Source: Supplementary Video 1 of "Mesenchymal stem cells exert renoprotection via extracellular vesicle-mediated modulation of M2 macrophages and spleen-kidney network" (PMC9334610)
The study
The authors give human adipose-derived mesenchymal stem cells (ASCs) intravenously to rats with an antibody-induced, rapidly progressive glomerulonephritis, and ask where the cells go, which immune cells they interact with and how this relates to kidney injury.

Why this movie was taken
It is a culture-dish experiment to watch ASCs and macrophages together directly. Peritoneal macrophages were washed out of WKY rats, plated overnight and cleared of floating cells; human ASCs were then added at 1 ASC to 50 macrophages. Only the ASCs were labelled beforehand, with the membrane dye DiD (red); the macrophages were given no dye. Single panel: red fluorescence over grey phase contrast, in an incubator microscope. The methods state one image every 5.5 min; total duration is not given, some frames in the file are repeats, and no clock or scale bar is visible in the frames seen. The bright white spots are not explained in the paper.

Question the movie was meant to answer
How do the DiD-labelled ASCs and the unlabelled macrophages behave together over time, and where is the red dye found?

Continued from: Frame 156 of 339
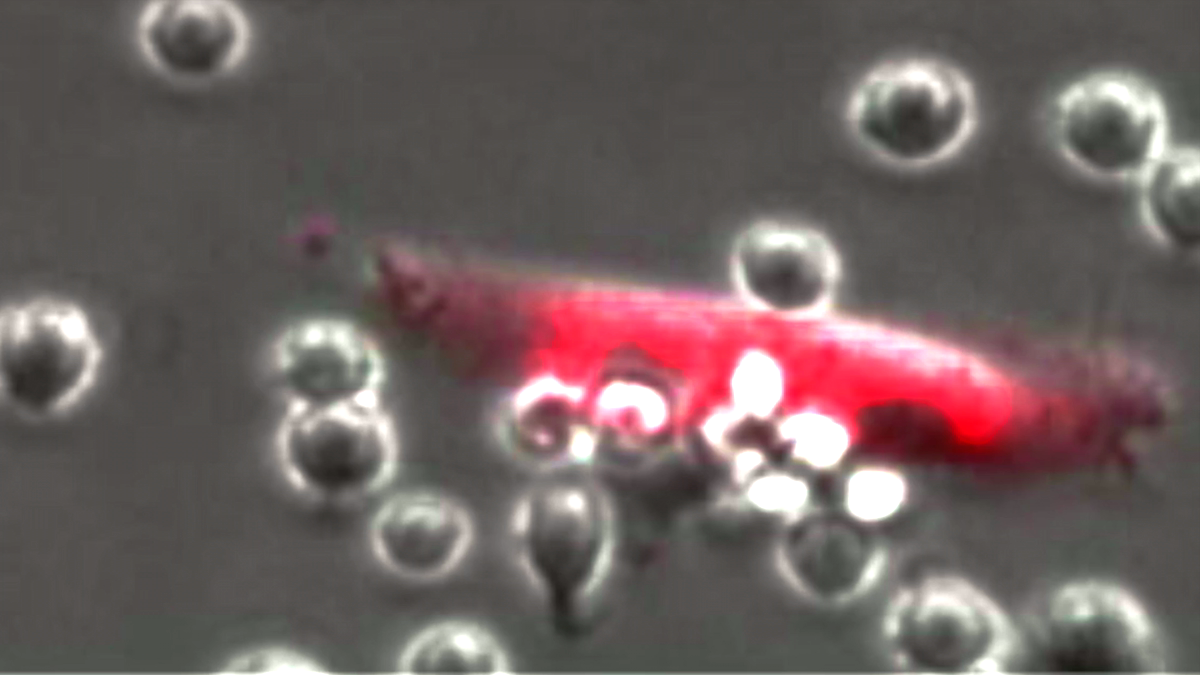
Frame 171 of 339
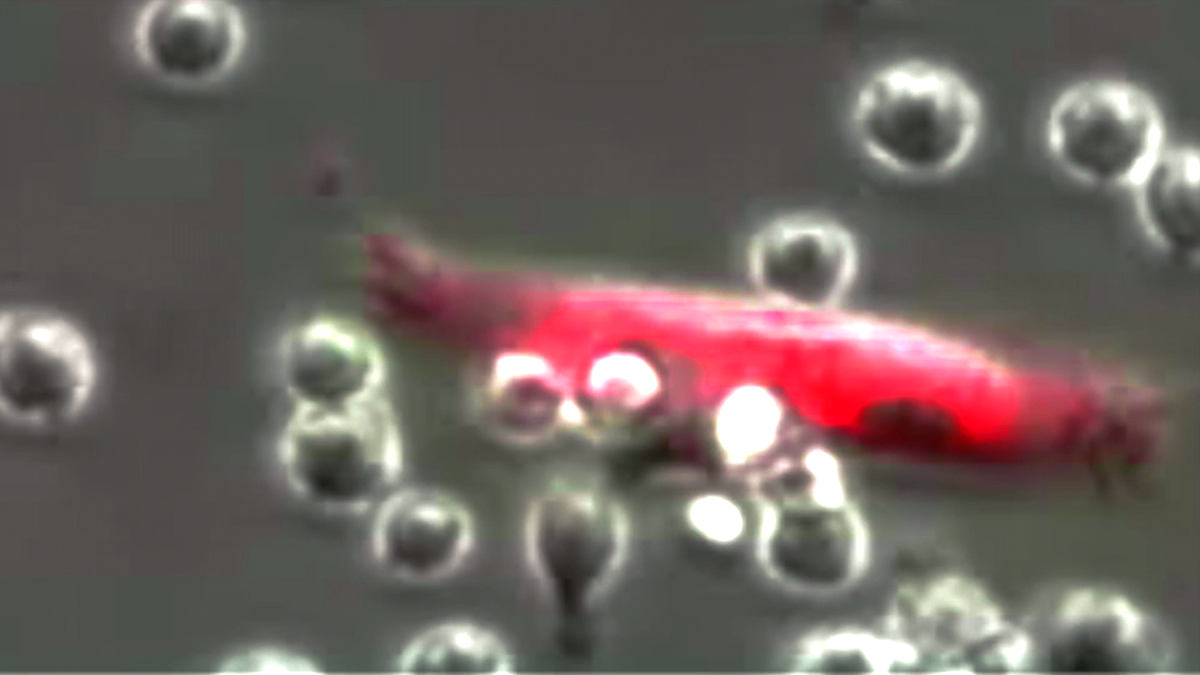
The lower-flank macrophage makes closer contact with the refractile bodies as their ring breaks up, all within one new image (about 5.5 minutes at the stated rate). It has moved toward the ASC, and its outline now joins a bright piece and a small, ring-like, weakly DiD-tinted structure at the ASC's edge. This is probably active handling, perhaps with a ruffle or phagocytic cup forming, but overlap would look similar. Fewer bright bodies are visible; some may have merged in outline, drifted off or been taken up, yet no clear bright or DiD-positive inclusion appears inside the macrophage.

Farther from the ASC, another macrophage changes from round to granular and irregular, which could be vigorous ruffling or blebbing from injury. The teardrop macrophage keeps a longer tail, without clear DiD.

The two ring-like bodies and the dark oval persist. The ASC remains spread, with separate fingers at both ends, so there is still no sign of its destruction. The free DiD particle has moved away from its tip.

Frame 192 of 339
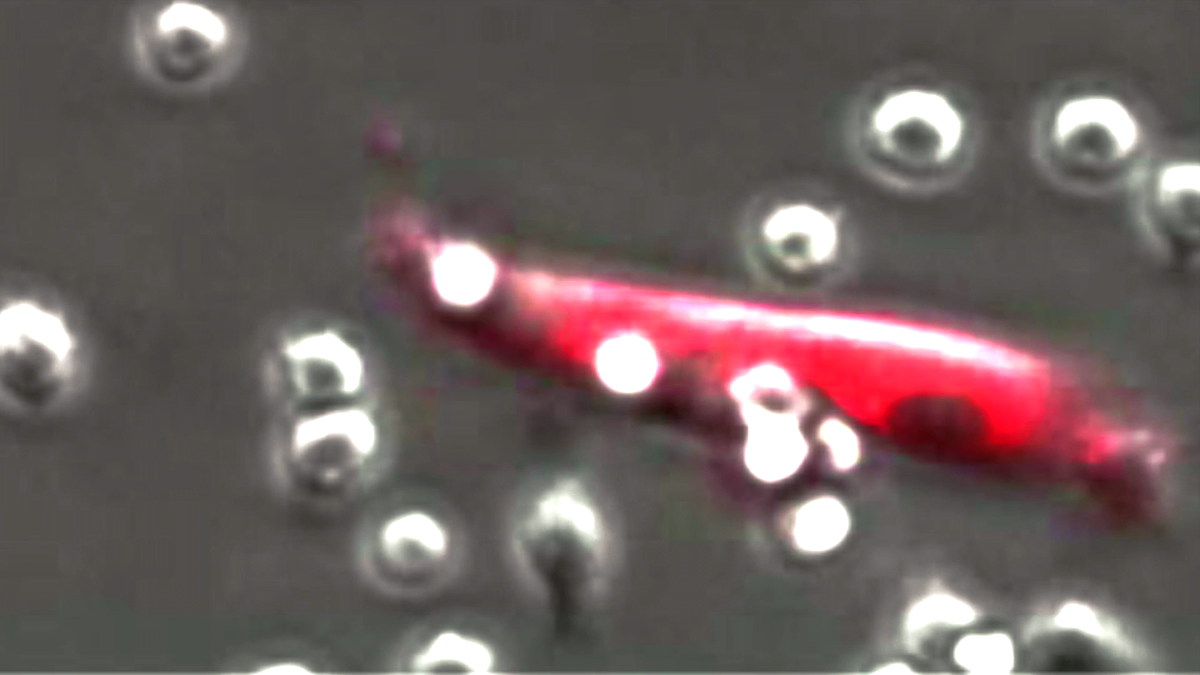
The ASC is reshaping its ends while the refractile bodies regroup on it, over two new images (about 11 minutes). One end draws its splayed fingers into a narrow, curved point, and the other becomes a blunt, ruffled margin; both are probably actin remodelling during probing, with the body still intact. The free DiD particle lies just beyond the pointed tip, drifting or perhaps tethered there.

The macrophage on the opposite edge separates from the ASC: a clear gap opens between them, and it carries no visible DiD. It had been against the ASC since frame 25, so prolonged contact did not visibly label it.

The two ring-like bodies turn solidly bright as focus shifts, so they are more likely refractile bodies than blebs. One separates from the flank, and one, perhaps the same, then lies on the pointed end, again favouring loose attachment.

Bright bodies crowd against the lower-flank macrophage until its outline is lost, so engulfment cannot be judged. The weak DiD haze there may be ASC margin. The granular macrophage rounds up, making its earlier shape look temporary. The dark oval shifts with the ASC's strongly labelled body, so it may be the nucleus after all.

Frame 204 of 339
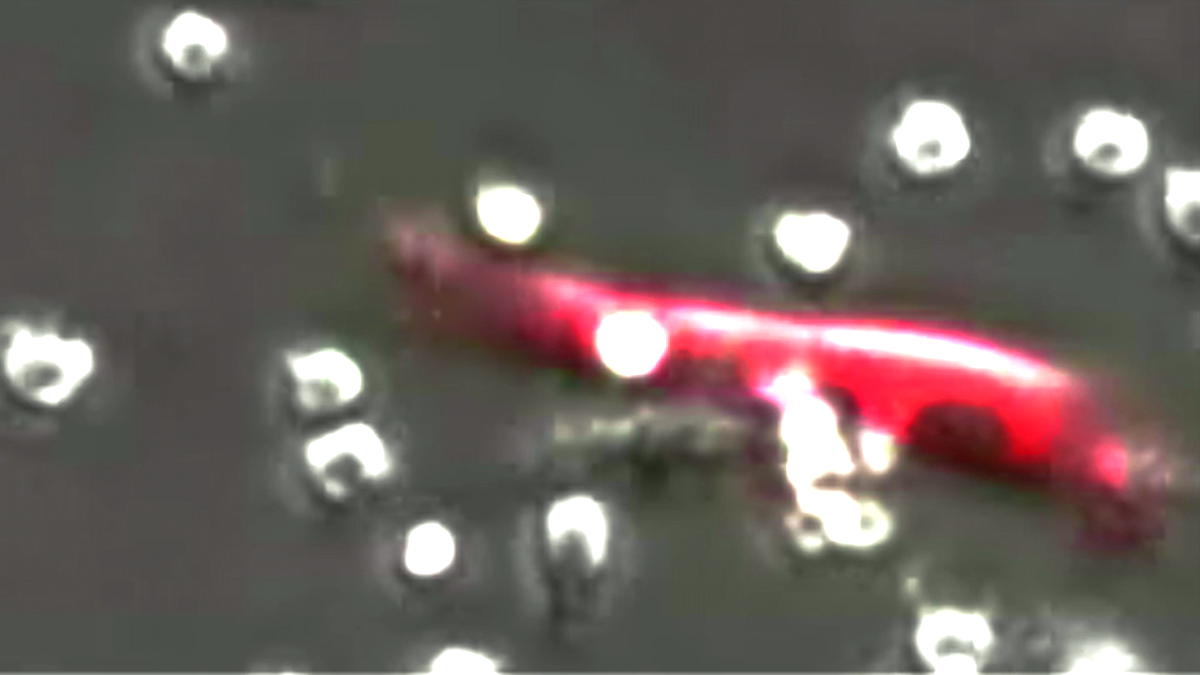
The cells around the ASC's flank change abruptly in one new image (about 5.5 minutes at the stated rate). A thin, granular, ruffled structure now lies between the flank and the teardrop macrophage, reaching toward the bright cluster. It has no clear DiD, so it is more likely a macrophage flattening out and ruffling its membrane than a sheet of ASC membrane. Debris from a ruptured cell would also fit, and its origin was not seen.

The refractile bodies in the cluster lose their separate round outlines and become one irregular, lobed mass, perhaps as macrophages press over or handle them; overlap and a focus change affecting all the cells also contribute. DiD tint at the mass's edge remains continuous with the ASC, so transfer is not shown. The body on the pointed end has probably moved off to the opposite side, again suggesting loose attachment.

The ASC stays spread and intact, though its pointed end is softer. The free DiD particle is not resolved in this freshly compressed frame, so its absence cannot be read as loss or uptake.

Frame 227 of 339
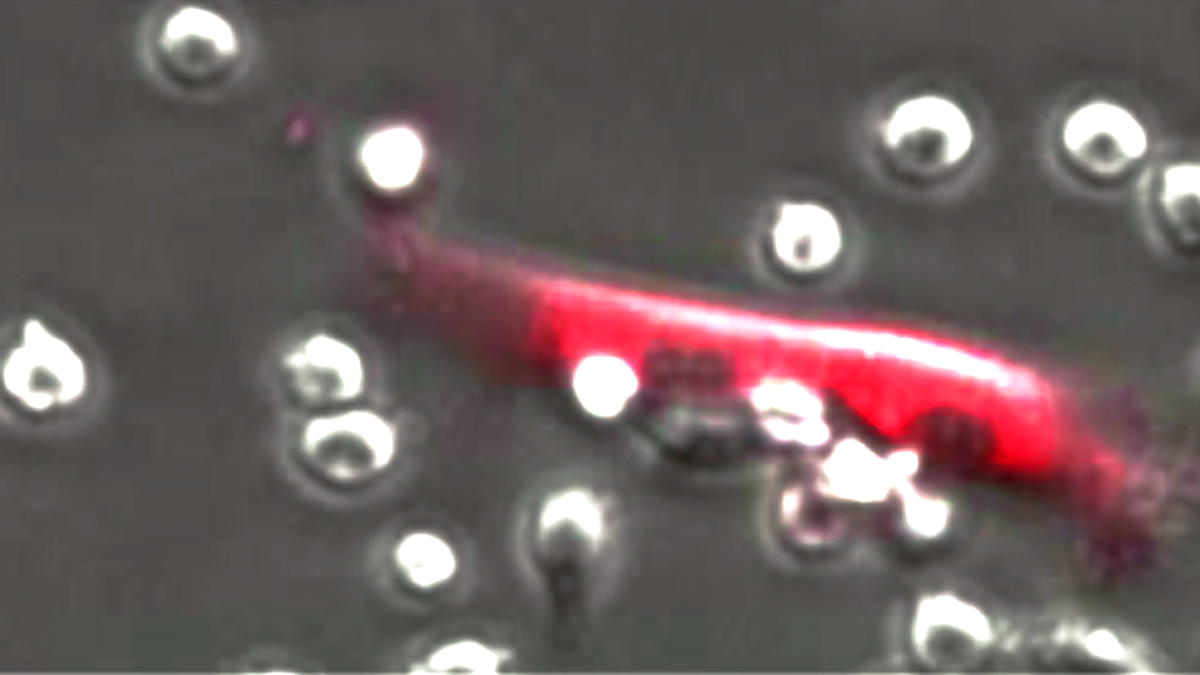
The macrophage beside the ASC probably gathers itself in and presses onto the flank, all within one new image (about 5.5 minutes at the stated rate). The thin, ruffled structure is gone, and a compact, dark, folded body now overlaps the ASC's edge nearby. This fits a spread macrophage contracting and climbing better than debris from a ruptured cell, though the link between the two is inferred.

The lobed mass resolves into several refractile bodies, so it was overlap rather than merging. At its outer edge, a ring-like profile carries weak DiD and is set apart from the ASC's strongly labelled body. It is a candidate for a macrophage holding ASC membrane, but a bleb or faint ASC margin could look the same.

The refractile body beside the pointed end now sits at its very tip, touching or tethered to it. A faint DiD fringe lies even on its side away from the ASC, which equally bright unlabelled macrophages nearby lack, so it may already carry dye; its glare hides the interior. The free DiD particle lies beyond the tip. The ASC remains spread, although dark notches interrupt its DiD at the flank, probably from overlying cells.

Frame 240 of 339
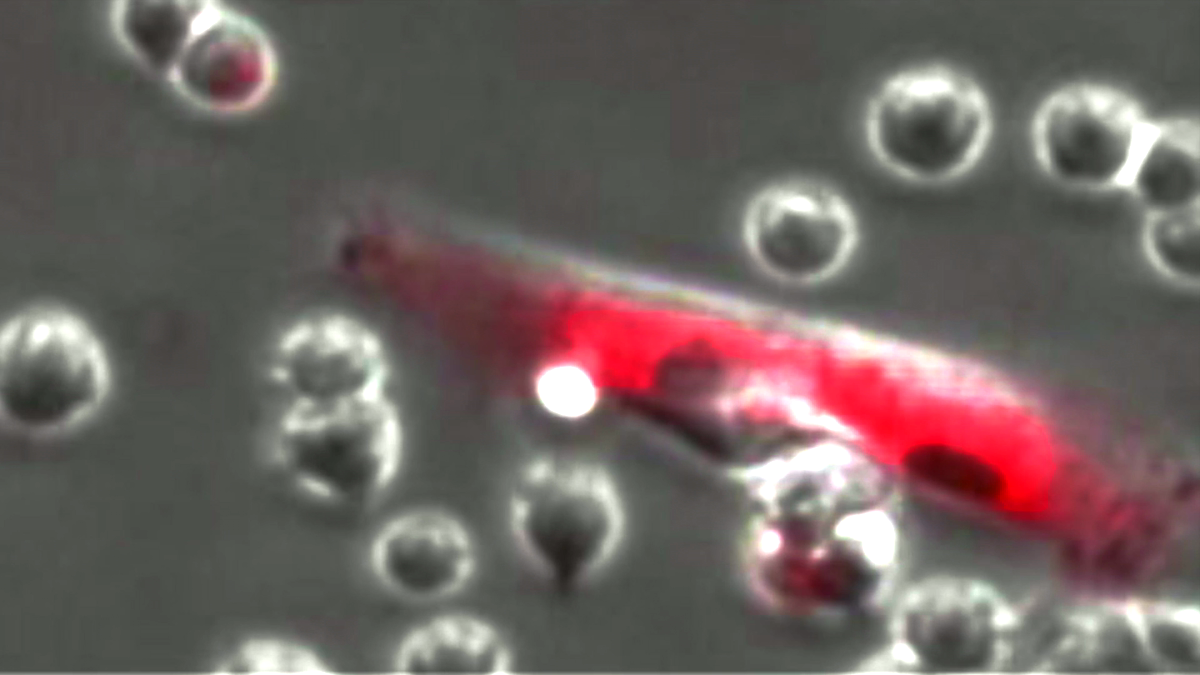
A macrophage-like cell now probably carries ASC-derived membrane, the strongest evidence for dye transfer so far. Over two new images (about 11 minutes at the stated rate), the refractile body leaves the ASC's pointed tip, and in the same step a round, macrophage-sized cell with DiD through much of its outline appears about three body widths away. It lies against the distant unlabelled macrophage present since the start, and keeps its dye as the pair moves. Overlap with the ASC cannot explain this. Attached macrophages hardly move between images, so the labelled cell is probably the loosely attached body, now settled. It may be a macrophage that took ASC membrane earlier; pickup was not seen, and surface dye remains possible. The free DiD particle vanishes too, but gave only about one-sixth of the cell's DiD signal, so it is unlikely to be the main source.

At the flank, the weakly labelled ring profile becomes a large, round body with bright inclusions, then with DiD concentrated in its outer part and a nearly dye-free gap toward the ASC. This strengthens uptake there, although a detached ASC fragment or bleb is not excluded.

The ASC stays spread. Its dark oval is now crisp and DiD-poor, favouring a nucleus.

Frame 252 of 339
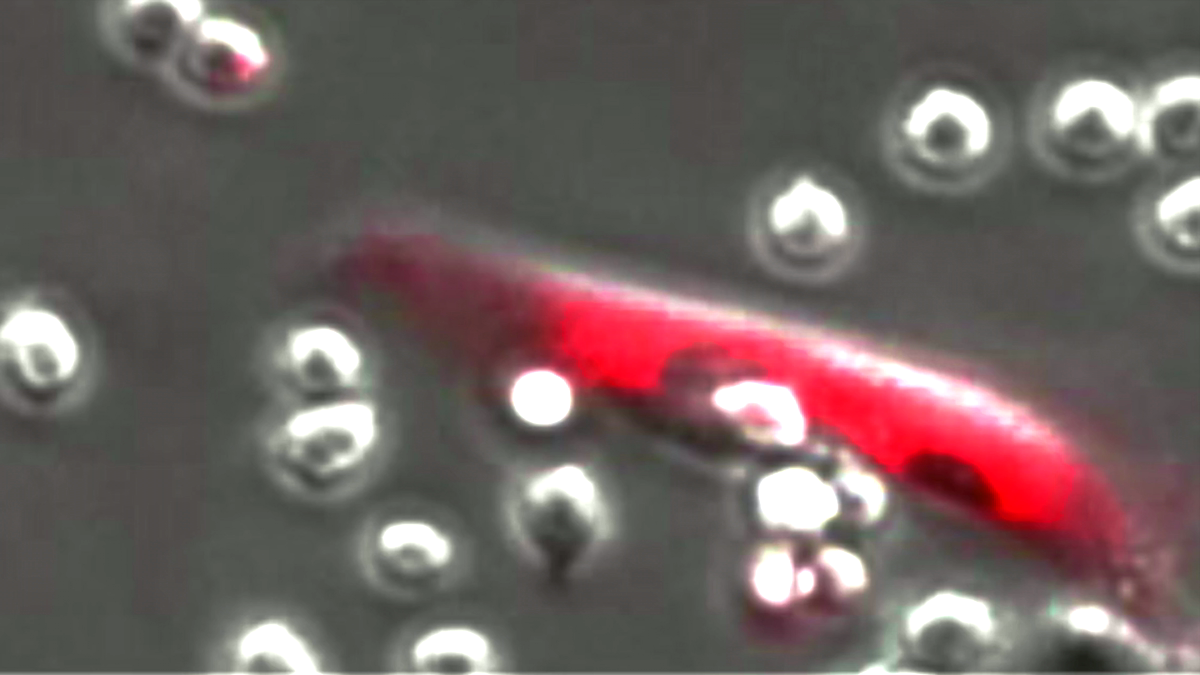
The macrophage beyond the ASC's pointed tip keeps its DiD while staying paired with its unlabelled neighbour, so the dye is travelling with that cell rather than flickering in and out. Over one new image (about 5.5 minutes at the stated rate), its patch becomes more compact and lies at the edge away from the partner. This could be a vesicle moving inside the cell, membrane stuck to its surface or the cell turning; a focus shift brightening the centres of all the macrophages prevents a choice.

At the flank, DiD persists at the cluster's outer edge, clear of the ASC's strongly labelled body, but the round outline that held it is lost among separate refractile bodies. Phagosomes, my reading at frame 240, are therefore no better supported than bright bodies clustered around a DiD-positive fragment or cell.

The ASC remains spread and strongly labelled, its DiD-poor oval still in place. Its far end tapers and bends, perhaps through remodelling, though defocus hides its fingers.

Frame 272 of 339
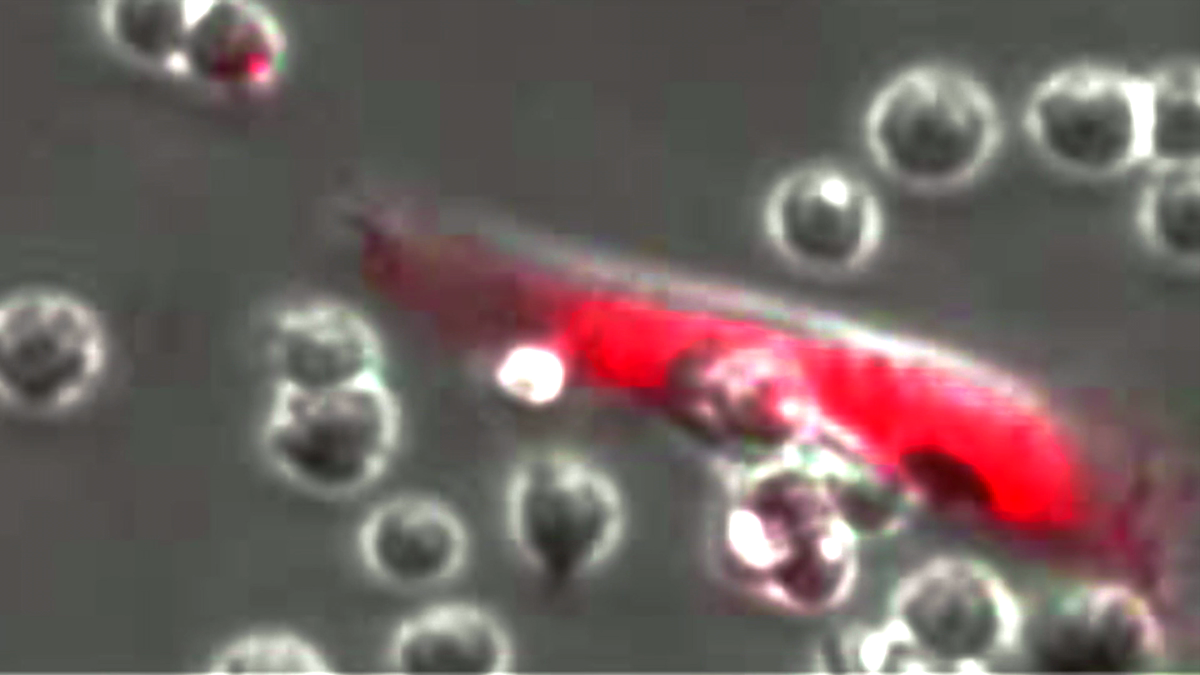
The macrophage-like cell beyond the ASC's pointed tip is concentrating its DiD, within another new image (about 5.5 minutes at the stated rate). It has a compact spot at its edge plus fainter signal inside its outline. Compared with frame 240, the spot is about twice as intense while the cell's total signal has risen little, so it is mainly gathering dye it already had rather than acquiring much more. This fits membrane collecting in a vesicle or phagosome better than before, though dye gathered at the surface, helped by a focus change, is still possible.

At the flank, a round outline again encloses bright inclusions and a DiD-tinted interior, clear of the ASC's strongly labelled body. Its apparent loss at frame 252 was therefore probably a focus effect, and a macrophage loaded with ASC membrane and refractile material regains support. A bleb or stacked bodies are not excluded.

The bright body over the ASC's edge now resolves as part of a rounded, granular profile, probably a macrophage lying on it. The isolated refractile body shifts against the ASC's margin and stays bright.

The ASC remains spread, with fine fingers visible again at its tip, so dye transfer has not required its visible destruction.

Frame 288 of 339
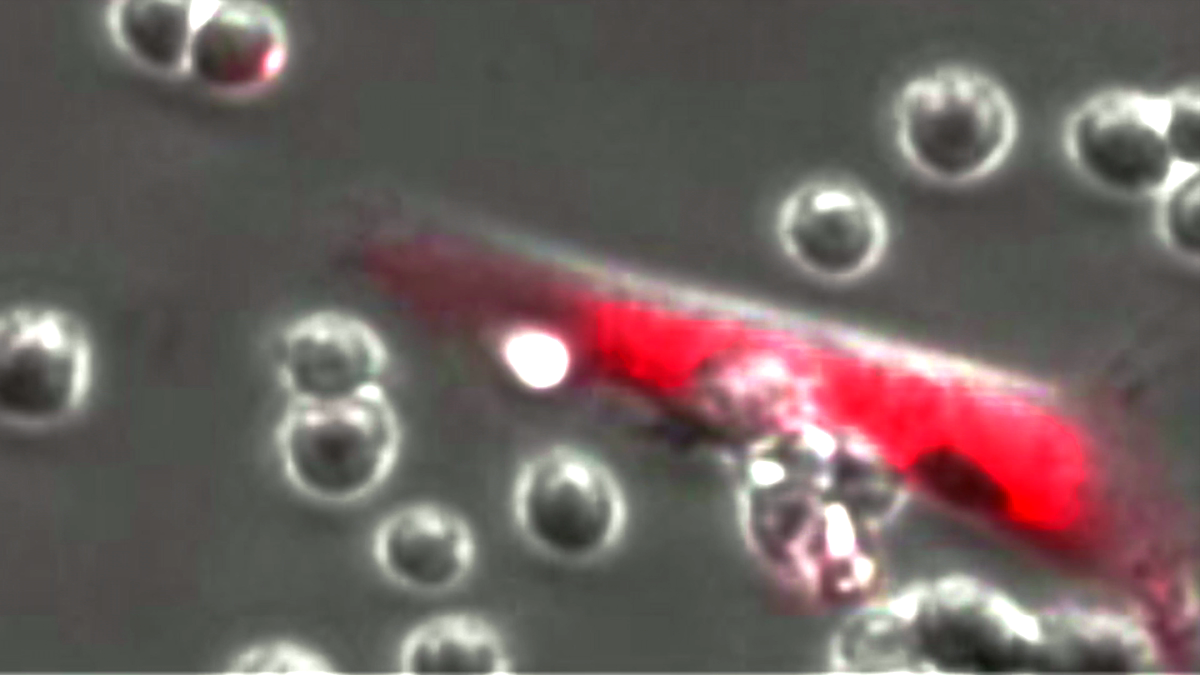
The dye-bearing material at the ASC's flank comes apart and regroups over two new images (about 11 minutes at the stated rate), showing that it was not one simple loaded cell. A small, round, clearly DiD-positive body first separates from an almost unlabelled one nearer the ASC. The two then lie within a single elongated, granular outline, with weaker DiD toward its outer end. This corrects my reading at frame 272 of one macrophage filled with ASC membrane. A macrophage handling a detached ASC fragment now fits as well as a small dye-loaded macrophage, and uptake is still not seen.

The macrophage beyond the pointed tip keeps its DiD, but as a crescent along its edge, so surface-bound membrane is again as plausible as a phagosome. The teardrop macrophage loses its tail and rounds up, probably by retracting it. Near the ASC's far end, several macrophages crowd into a lobed group, though fusion is not shown. The ASC stays spread and strongly labelled; focus softens its fingers.

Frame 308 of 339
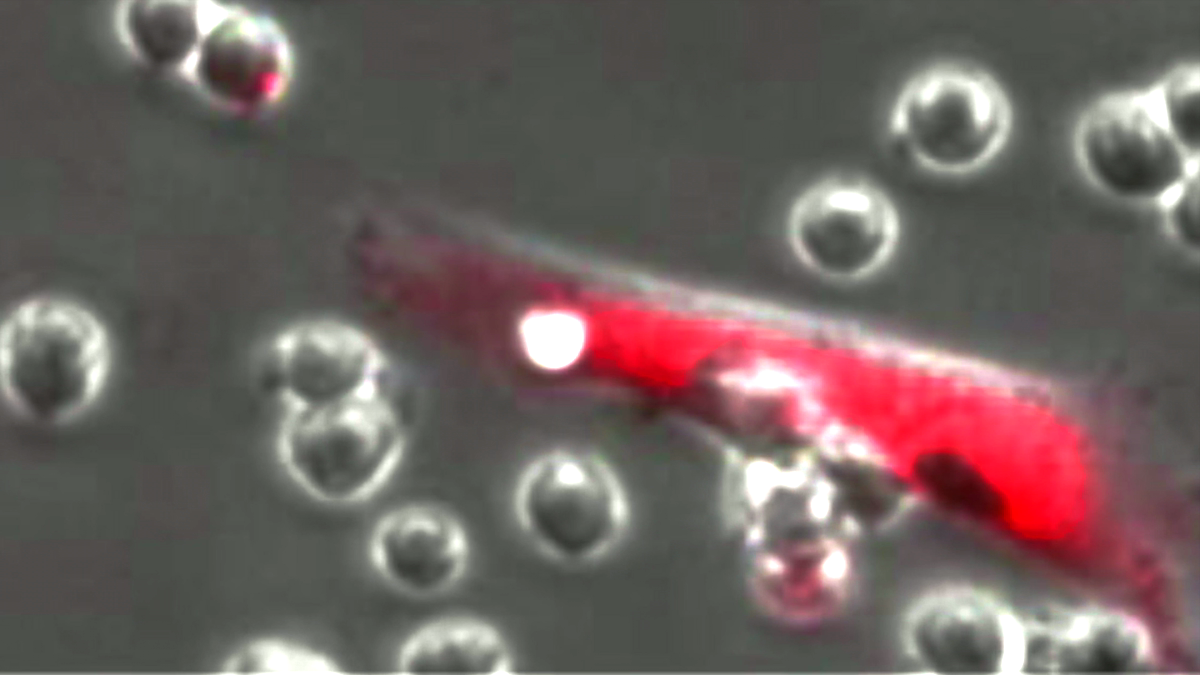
The DiD-bearing cell or fragment at the ASC's flank separates again, within one new image (about 5.5 minutes at the stated rate). The elongated outline resolves into an almost unlabelled part with refractile pieces nearer the ASC and, at its outer end, a round body nearly macrophage-sized. Its DiD lies mostly inside a paler rim, which favours a macrophage with internalised ASC membrane over a simple fragment, although a rounded ASC fragment carrying dyed internal membranes is not excluded. A thin, pale fold now bridges the cluster and the ASC's edge, probably a macrophage ruffle or a strand of ASC margin.

The macrophage beyond the pointed tip shifts with its partner and keeps its DiD, now gathered from a crescent into a compact spot. The dye therefore stays with a moving cell, but its depth is unresolved.

The crowded group near the ASC's far end loosens into separate macrophages, supporting temporary contact rather than fusion. The isolated refractile body moves onto the ASC, which stays spread and strongly labelled.

